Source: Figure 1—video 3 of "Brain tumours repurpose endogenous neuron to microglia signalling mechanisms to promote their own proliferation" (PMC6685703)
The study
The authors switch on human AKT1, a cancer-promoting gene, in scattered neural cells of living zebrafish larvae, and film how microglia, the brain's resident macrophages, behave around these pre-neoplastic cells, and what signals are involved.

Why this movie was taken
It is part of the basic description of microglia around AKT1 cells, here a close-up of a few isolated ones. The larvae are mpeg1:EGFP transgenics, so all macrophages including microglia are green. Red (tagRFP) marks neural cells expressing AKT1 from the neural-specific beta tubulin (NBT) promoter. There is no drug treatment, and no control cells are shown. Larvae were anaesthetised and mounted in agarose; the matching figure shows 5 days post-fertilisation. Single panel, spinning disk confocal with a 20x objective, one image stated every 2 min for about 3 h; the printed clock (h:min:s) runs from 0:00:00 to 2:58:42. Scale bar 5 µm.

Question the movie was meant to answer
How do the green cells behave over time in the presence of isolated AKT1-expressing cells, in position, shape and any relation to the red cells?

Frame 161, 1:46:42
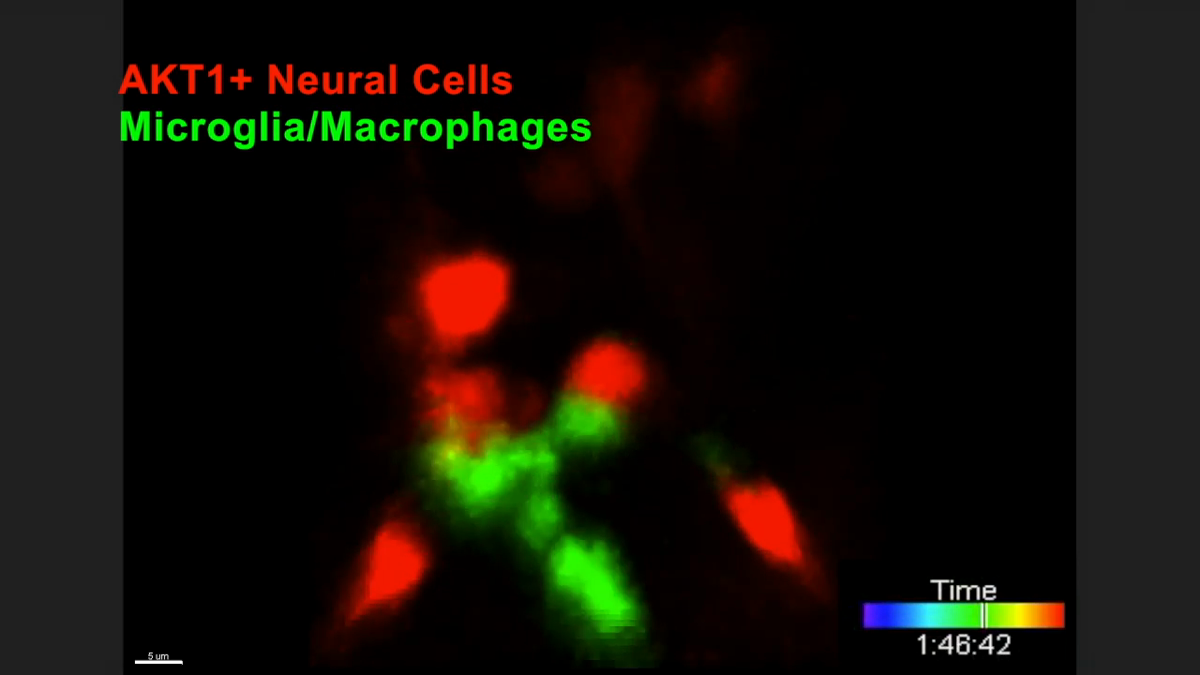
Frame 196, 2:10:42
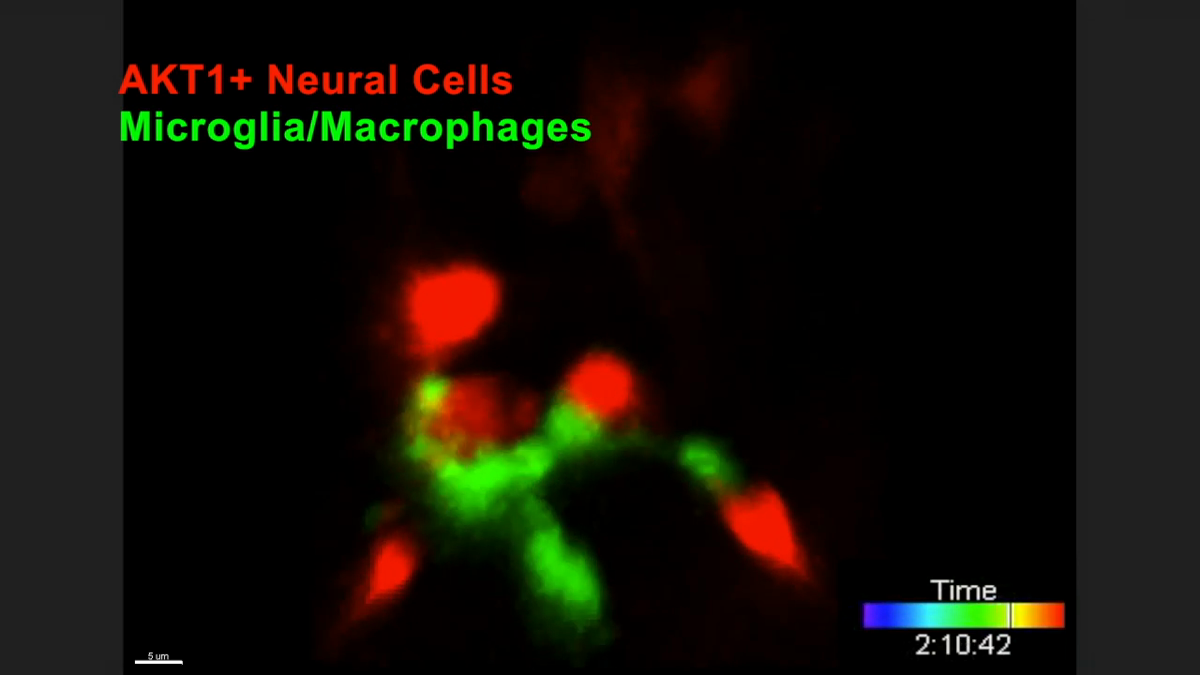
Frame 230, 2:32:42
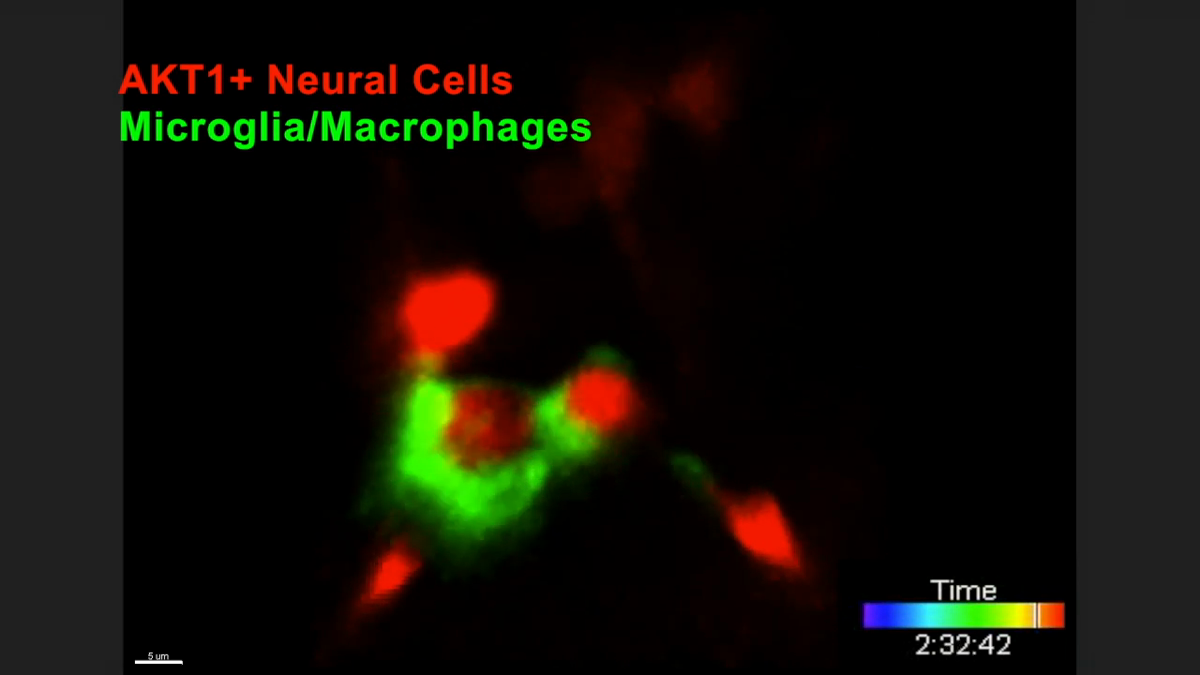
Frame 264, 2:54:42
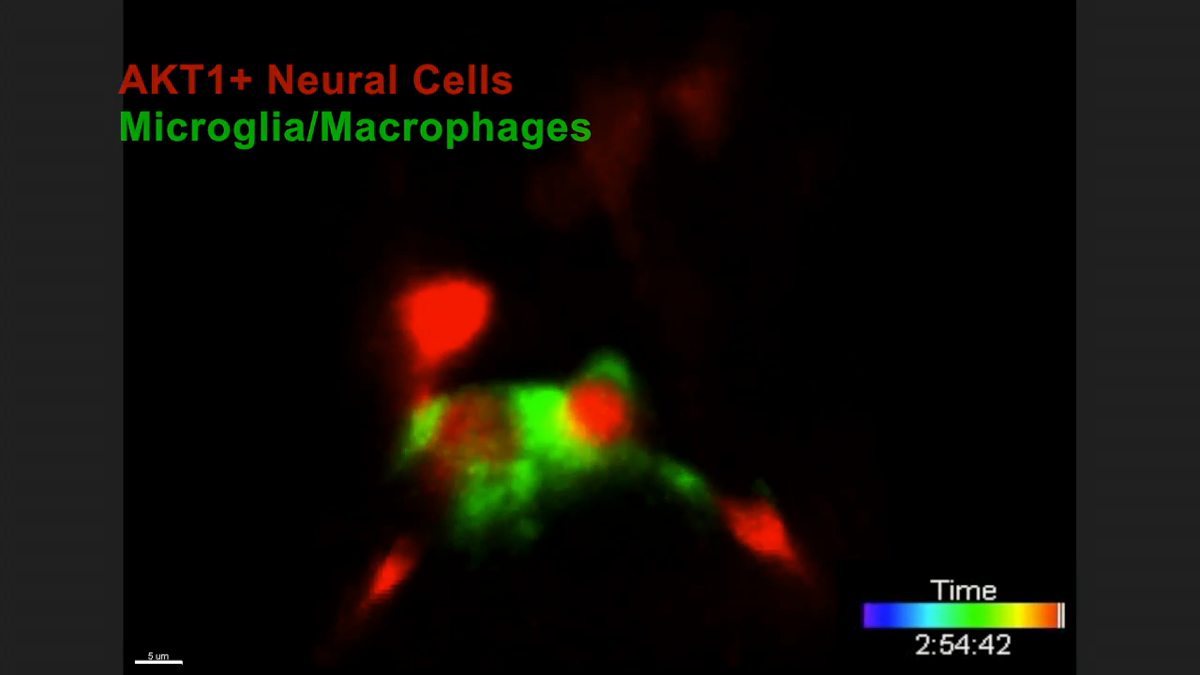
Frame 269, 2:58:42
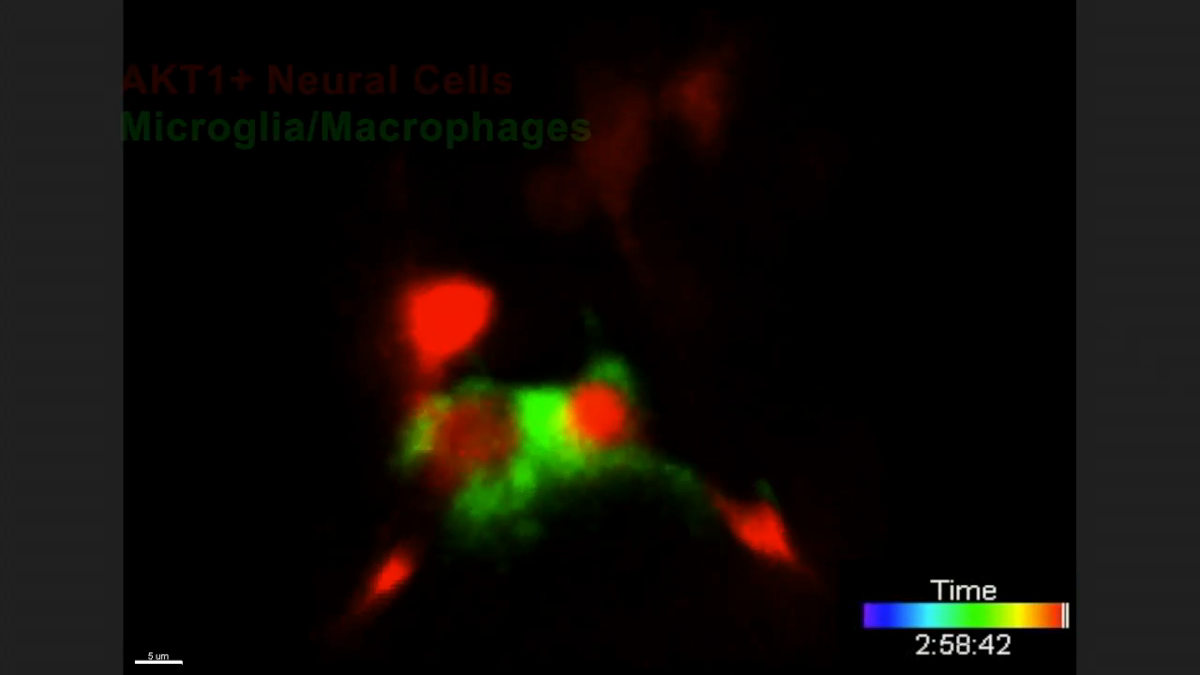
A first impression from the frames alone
The dim round 'neighbour' seen late may not be the bright neighbour seen early. Seen: the bright neighbour dims and becomes patchy from about 1:26-1:30. A dim lobe stands beside it by 1:46. At 2:12-2:22 the two merge into one dim oval, and by 2:28 one dim round profile lies in the cup, centred visibly closer to the first AKT1 cell than the bright neighbour was. Inference: three readings fit. The lobe may be drawn back into the neighbour; the cup may squeeze the neighbour toward the first cell; or a dimmer cell may come into view as the bright one sinks, loses fluorescence or is removed. The last would weaken the statement that the neighbour survived wrapping, and so the main argument against phagocytosis.

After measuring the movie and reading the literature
Wrapped tumour-like cell fades, probably not swapped
In one movie, one red pre-tumour cell wrapped by a microglial cell loses about half its displayed red, and it is probably the same cell throughout, because its dimmer side lobe stays beside it until about 2:42, though a flat projected movie cannot prove that.

The test that would settle this, following each red object plane by plane or by its nucleus, cannot be run on a projected movie. What follows concerns one neighbour cell in one movie.

The fading is real. The neighbour's core is clipped until about 90 min, then falls to 203 by 96 min and 125 at the end, while the cell above and the first AKT1 cell stay at 235-240. Two measurements temper this: the red display changes between 84 and 96 min, though distant dim cells lose only about 10%, and two cells outside the cup fade late.

Is the late dim cell the same one? Probably, about 75%. The dim lobe is already a shoulder on the bright neighbour from about frames 46-62. From 88 to 162 min lobe and body are separate peaks in 37 of 38 time points, first 65 and later 55 px apart. They do not merge at 2:12-2:22, and the lobe did not become the late profile. The shift toward the first cell is about 2.6 µm from the dimming stage, but under 1 µm from the bright neighbour by one measure and 12-17 px by another. It reverses by 178 min, as green leaves that edge (r = -0.80). Whether the cup pushes or covers the cell is untested.

Several results go the other way. While it fades, the neighbour moves about 14 px left and its right side dims first. Outline overlap falls to 0.74 and 0.84 at two steps, and would not detect a cell replaced in place. The lobe is not a separate peak in any of 44 time points before 88 min, and in only 1 of 8 after 162. Red pieces found late are unclassified. A dimmer cell hidden behind the clipped one remains possible, about 20%.

The cause of fading is untested. Depth or shape change, display change, bleaching, death and uptake all fit. Neither survival nor phagocytosis is shown.

Figure 1D shows the same cell bright at 60 min and dim at 120 and 180; the passages read describe only wrapping. The nearest paper opened, PMC5821457, reports long wrapping of AKT1 cells without phagocytosis. What is left is one faded wrapped cell of uncertain fate. Other movies do not test it: one contacted cell in video 4 stays bright, and fading objects in video 2 are not more common near microglia by an unchecked automatic count. This is worth a look at the original stack, no more.

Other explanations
1. Another, dimmer cell comes into view as B sinks or is removed (about 20%). For: early clipping, leftward move and uneven dimming at 80-100 min, late shrinkage of D and E. Against: no second body-sized profile identified, no gap or jump.
2. The lobe replaces B (about 5%). Against: both peaks in 37 of 38 time points at 88-162 min.
3. Lobe drawn into B (compatible with the same cell; about 10-15%). For: spacing 65 to 55 px, then peak lost. Against: green enters the lobe's place at that time (16 to 113-125).
4. B dying or taken up (about 25-30%; compatible with the same cell). For: B-specific loss, patchy red, near-complete green ring at 2:38, unclassified red pieces. Segmented area falls 7,665 px (0 min) to 5,532 (80), then mostly 4,700-5,900; early area is inflated by clipping, so neither shrinkage nor kept size is shown. Against: most area change precedes dimming; the ring reopens at 164-178 min.
5. Display change alone (under 10%): other dim red fell about 10%.
6. Green hides red: full masking rejected, partial masking not.

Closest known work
Nearest: PMC5821457 (passages opened): same group and AKT1 model, microglia flatten around isolated AKT1 cells for hours, phagocytosis stated as not observed. Left as new: only that 1 wrapped cell fades, with cause unknown. Others, passages opened: PMC5124743, U87/U251 not engulfed, HT1080 engulfed; PMC3001901, macrophages engulf whole HRAS-transformed skin cells; PMC4553390, ablated neurons engulfed in about 27 min on average; PMC9674339, phagocytic cups may abort.

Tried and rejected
Full masking of red by green was rejected because bright mixed pixels exist. A missing time point or stage jump at 144 min was rejected. Display change as sole cause of fading was rejected. Fading linked to green surroundings in video 2 was looked for and not found, with unvalidated tracking. The first version of this report said the cell keeps its size and does not break up; area was limited by the measuring disc and by clipping, and red pieces were left unclassified, so both statements are withdrawn. Overlap was not tested on a known swap, so it is only weak evidence.

